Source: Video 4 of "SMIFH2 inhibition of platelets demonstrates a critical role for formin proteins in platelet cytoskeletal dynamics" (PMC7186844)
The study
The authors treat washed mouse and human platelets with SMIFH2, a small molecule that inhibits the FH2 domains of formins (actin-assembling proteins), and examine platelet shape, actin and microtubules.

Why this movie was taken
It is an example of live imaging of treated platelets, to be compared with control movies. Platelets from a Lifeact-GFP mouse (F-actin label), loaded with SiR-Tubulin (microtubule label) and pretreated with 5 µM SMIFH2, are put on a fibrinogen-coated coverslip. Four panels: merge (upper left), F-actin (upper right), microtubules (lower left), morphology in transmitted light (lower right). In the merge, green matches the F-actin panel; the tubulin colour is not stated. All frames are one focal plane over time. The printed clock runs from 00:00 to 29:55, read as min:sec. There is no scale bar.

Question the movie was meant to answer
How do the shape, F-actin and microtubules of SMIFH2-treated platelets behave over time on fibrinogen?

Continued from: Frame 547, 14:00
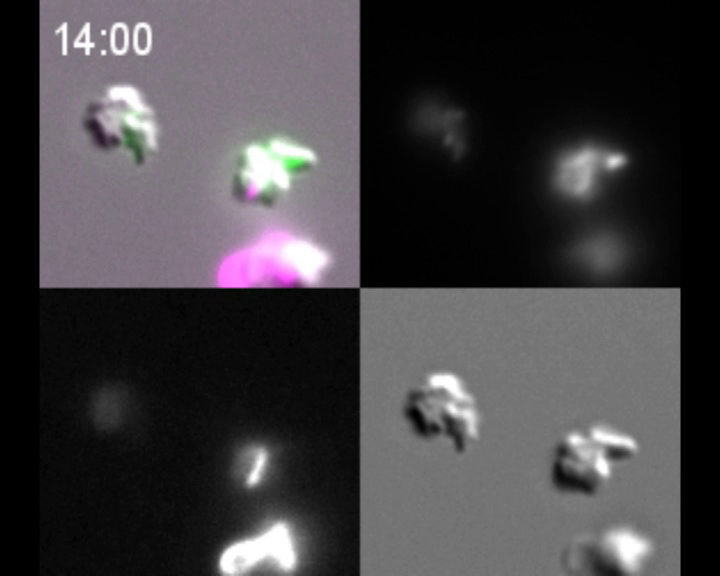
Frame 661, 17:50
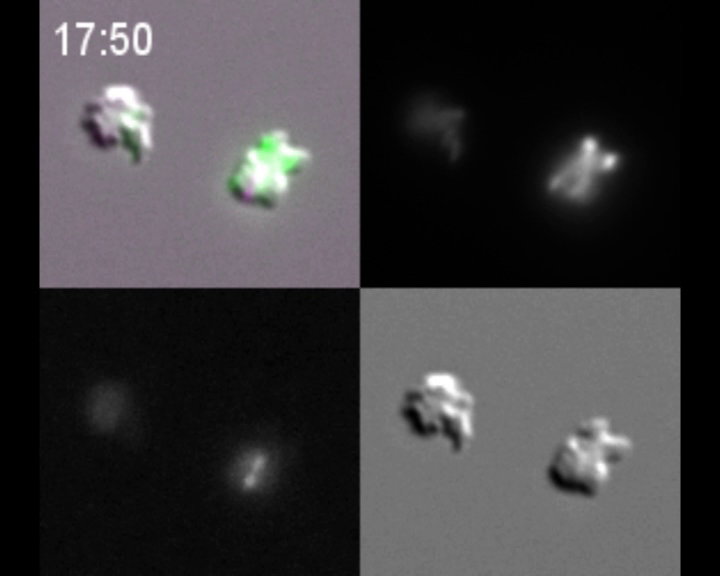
The second platelet is reorganising its actin under SMIFH2. The third slid out of the imaged area by about 14:20, still carrying its tubulin loop and without being captured there. From about 14:30 the second cell raises a second blunt protrusion next to the first, which becomes slightly shorter and stubbier. Lifeact-GFP enters the new one as a faint streak and by about 17:00 marks both tips brightly. In the body, its diffuse signal opens into a hollow loop around a dark centre from about 14:10, close to where the tubulin bar lies. From about 16:10 it resolves into linear strands, one reaching the opposite edge. These are probably actin bundles joining adhesion sites, built by Arp2/3, residual formin activity or myosin-driven bundling of existing filaments. Flattening toward the glass could also sharpen them. Still no broad lamellipodium forms.

SiR-Tubulin remains a bar inside the body, but dims steadily and by 17:50 looks like two joined spots. Bleaching could explain the dimming; the uneven shape and slight shortening may reflect further tilting, band compaction or partial microtubule loss. The tubulin does not visibly reopen into a ring or enter the new protrusion.

The first platelet hardly changes, so its spreading appears stalled.

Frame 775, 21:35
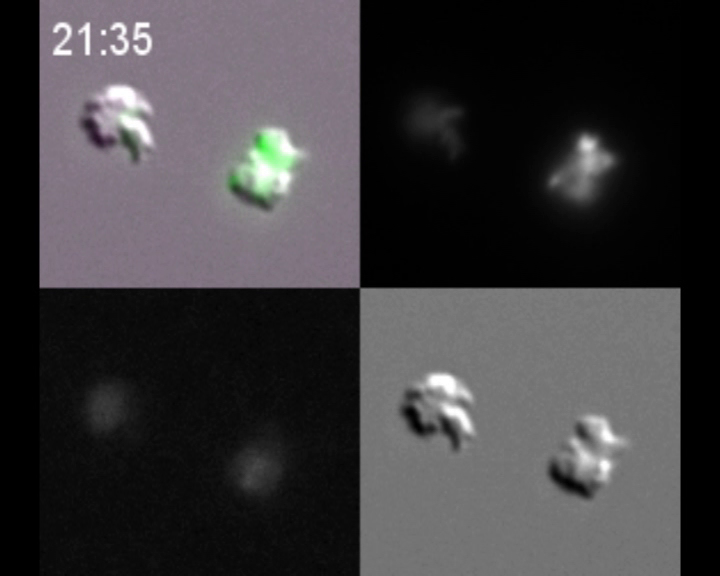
The second platelet keeps shifting actin around its protruding side without spreading appreciably. The bright Lifeact-GFP spot at the side protrusion's tip fades steadily from 17:50, mostly by 19:40, while the neighbouring tip stays bright and the space between them fills with diffuse signal. Over the same interval, the side protrusion thins to a short spike and its neighbour becomes a rounded lobe. Filaments are probably turning over at one tip while a small, perhaps Arp2/3-built web forms between the two. The strand reaching the opposite edge persists, but the body's other strands blur.

The tubulin bar sinks into a faint disc much like the first platelet's, which has barely dimmed since about 12:25. A haze that does not bleach would hide a bleaching bar, so the lost contrast alone proves nothing. The bar's signal above that haze falls faster with time, however, from roughly a fifth per minute to more than a third. Simple bleaching should not quicken, so microtubule disassembly, or the band moving out of focus inside the cell, probably contributes. This sequence alone cannot be assigned to SMIFH2.

The first platelet also remodels slightly. Lifeact-GFP fades in its long protrusion but less in the short arm, which becomes the brighter, and a notch opens between them. The filled gap of 12:25 has probably retracted.

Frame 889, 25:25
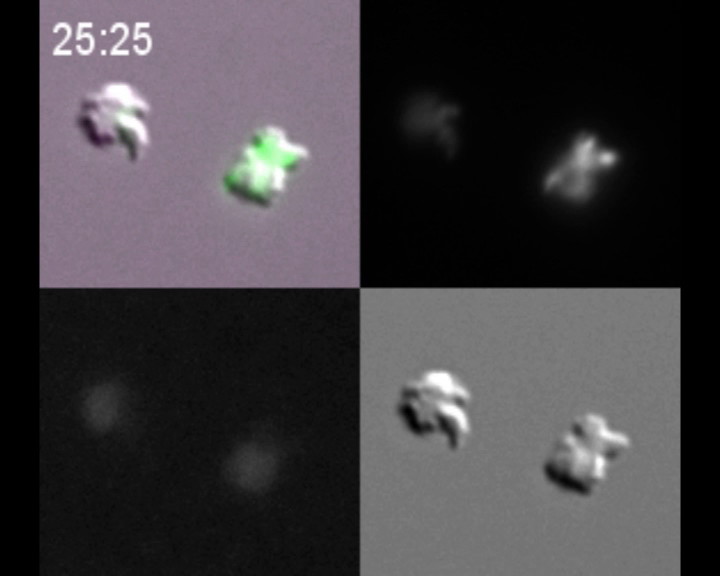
The second platelet switches actin back to its side protrusion under SMIFH2, so its actin is still being remodelled although the cell hardly spreads. The tip that had lost its Lifeact-GFP spot brightens again from about 22:10, by roughly a quarter, and by 25:25 is slightly the brightest point in the cell. Meanwhile the neighbouring lobe's spot splits into two short prongs and weakens. The side spike thickens into a blunt finger over the same period. Bleaching cannot explain a signal that returns, which supports local filament turnover, probably at a renewed contact with fibrinogen, though the tip dropping back toward the glass would look similar. The body strands also sharpen, including the one reaching the opposite edge, through bundling under tension or slight flattening.

The last trace of the tubulin bar fades into an even, dim disc of steady brightness. Unbound probe or autofluorescence that does not bleach explains a steady residue well; dispersed microtubules could also be present, and the drug's part is unknown.

The first platelet stays stalled. At 22:55–23:05 another platelet drifts past between the two cells, blurred and above focus, and is not captured.

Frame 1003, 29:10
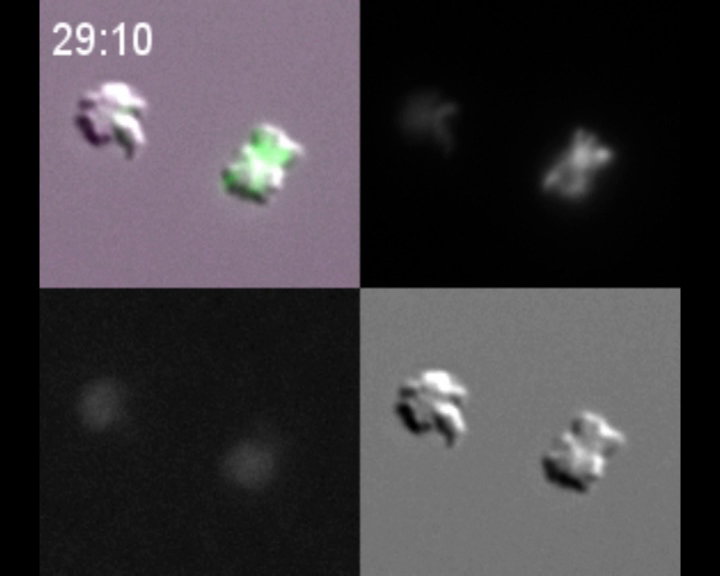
The second platelet's actin evens out, mainly because its lobe loses signal, and the cell still does not spread. The lobe's Lifeact-GFP spot drops by about a quarter and by 29:10 is drawn out into two thin prongs. The side tip dims only slightly more than the cell as a whole, most clearly after 26:40. The strands that joined the body to the lobe, the side tip and the opposite edge since about 17:00 therefore stand out with more even brightness. Filaments have probably disassembled at the lobe's tip while the tension-bearing strands persisted, though a lobe lifting off the glass would dim too. The side finger shortens slightly and the notch beside the lobe becomes shallower from about 27:15, as the finger retracts or a narrow web fills the gap. The dominance of the side tip at 25:25 was therefore partial and temporary, consistent with continued filament turnover despite SMIFH2.

SiR-Tubulin remains an even, dim disc in both cells, with no ring or bar re-forming. This still cannot separate dispersed microtubules from residual haze.

The first platelet stays anchored and does not expand. Its long protrusion keeps losing Lifeact-GFP while the short arm holds its signal.

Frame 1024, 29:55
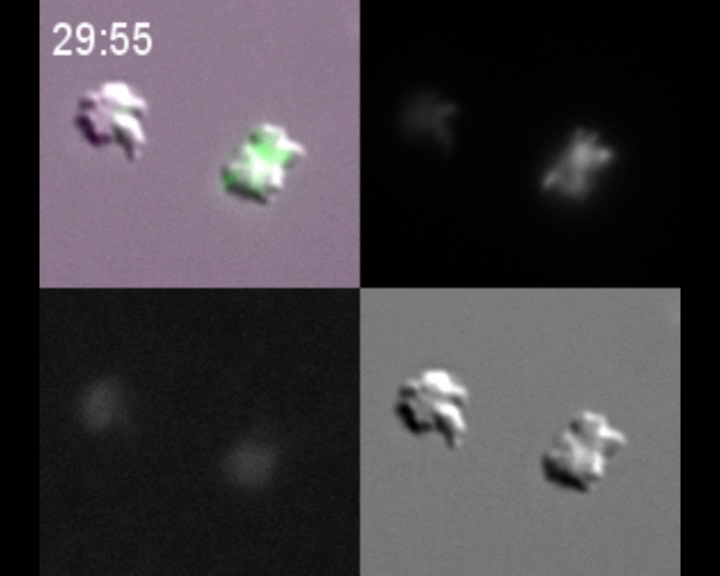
Both captured platelets end the movie anchored and still hardly spread. Over these 45 seconds the second platelet keeps its outline and its connected actin strands, with Lifeact-GFP still reaching the lobe, the side tip and the opposite edge. The side tip looks slightly more pointed, too small a change to show new growth. The strands have therefore outlasted the earlier switching between tips, as expected if they are under tension and held at adhesion sites, though filaments could still be turning over within them. The first platelet's outline and actin fork do not visibly change.

SiR-Tubulin stays a dim disc in both cells, leaving the fate of their microtubules open.

After about 29 and 21 minutes near fibrinogen, these two SMIFH2-treated cells have adhered and assembled local actin, but formed no broad lamellipodium. Whether the drug limits their spreading depends on the control movies and more cells.

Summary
Platelets sense immobilised fibrinogen through integrin αIIbβ3, whose signalling drives actin assembly and rearrangement of the marginal microtubule band. Here three SMIFH2-pretreated platelets sank into an empty field and two were captured. The first arrived at about 00:40, extended one blunt protrusion from about 02:30, was largely anchored by 03:00 and added a short actin arm from about 05:30. It then stalled, although after 17:50 its actin faded from the protrusion more than from the arm. The second wandered at 08:10–08:35 and was captured. It showed Lifeact-GFP spots from 08:50, an actin-tipped protrusion from about 10:30 and a second one from about 14:30. Actin strands crossed its body from about 16:10 and persisted to 29:55 while brightness shifted between the two tips.

The second cell showed a ring-like band at 08:20 that narrowed to a bar by 11:10. SiR-Tubulin structure faded to a faint, steady disc in the first cell by 12:25 and in the second by about 23:00. The third platelet, elongated and rich in microtubules, tumbled through at 13:00–14:10 and left by about 14:20 without visible capture. Neither captured cell formed a broad lamellipodium.

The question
The movie answers the descriptive question partly. Both captured platelets adhere, become knobbly and extend a few short, blunt protrusions, but hardly spread (compare 13:15 with 29:55). F-actin assembly continues locally, and the second cell's side-tip signal returns at 22:10–25:25, so its actin remains dynamic. A ring-like microtubule array is present after pretreatment (08:20), later appears as a bar (13:15), and finally leaves only haze (29:55).

The paper's control movies differ. The first control cells have many thin filopodia by about 01:10–01:20; one spreads broadly, while later arrivals in the other movie make long filopodia and spread less. Control tubulin rings dim by roughly 5–10% per minute but are still resolved after 17 and 26 minutes, whereas here the band's loss speeds up to a third or more per minute. The other SMIFH2 movie repeats the blunt protrusions, poor spreading and fading band. This favours a drug effect on protrusion and probably on microtubules. It does not prove one: there are few cells, exposures may differ, a band tipped out of focus also fades, and SMIFH2 can affect myosins (PMC8121067).

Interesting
1. The third platelet resembles a barbell proplatelet, with a continuous bundle joining two ends (13:20, 13:50, 14:00). It could be an unfinished division product or two attached platelets; I am moderately confident in the barbell. Elongated platelets also drift through a control movie, so its shape need not come from SMIFH2. Membrane staining with three-dimensional tubulin imaging, and counts before and after SMIFH2, would test this.

2. The second platelet's ring becomes a bar while its actin protrusion grows (09:50–12:25). The bar is no longer than the ring was wide, whereas flattening a ring of fixed length should lengthen it by about half. I therefore favour the disc tipping edge-on over actomyosin squeezing, with some confidence. Fast z-stacks with and without a myosin inhibitor would separate them.

3. Actin brightness alternates between the second cell's tips while strands link them across the body (16:10–29:10). Adhesion sites may compete for actin, held together under tension. The alternation is fairly clear but its cause is a guess. TIRF imaging with an adhesion marker, photobleaching recovery, and Arp2/3 or myosin inhibition would test it.

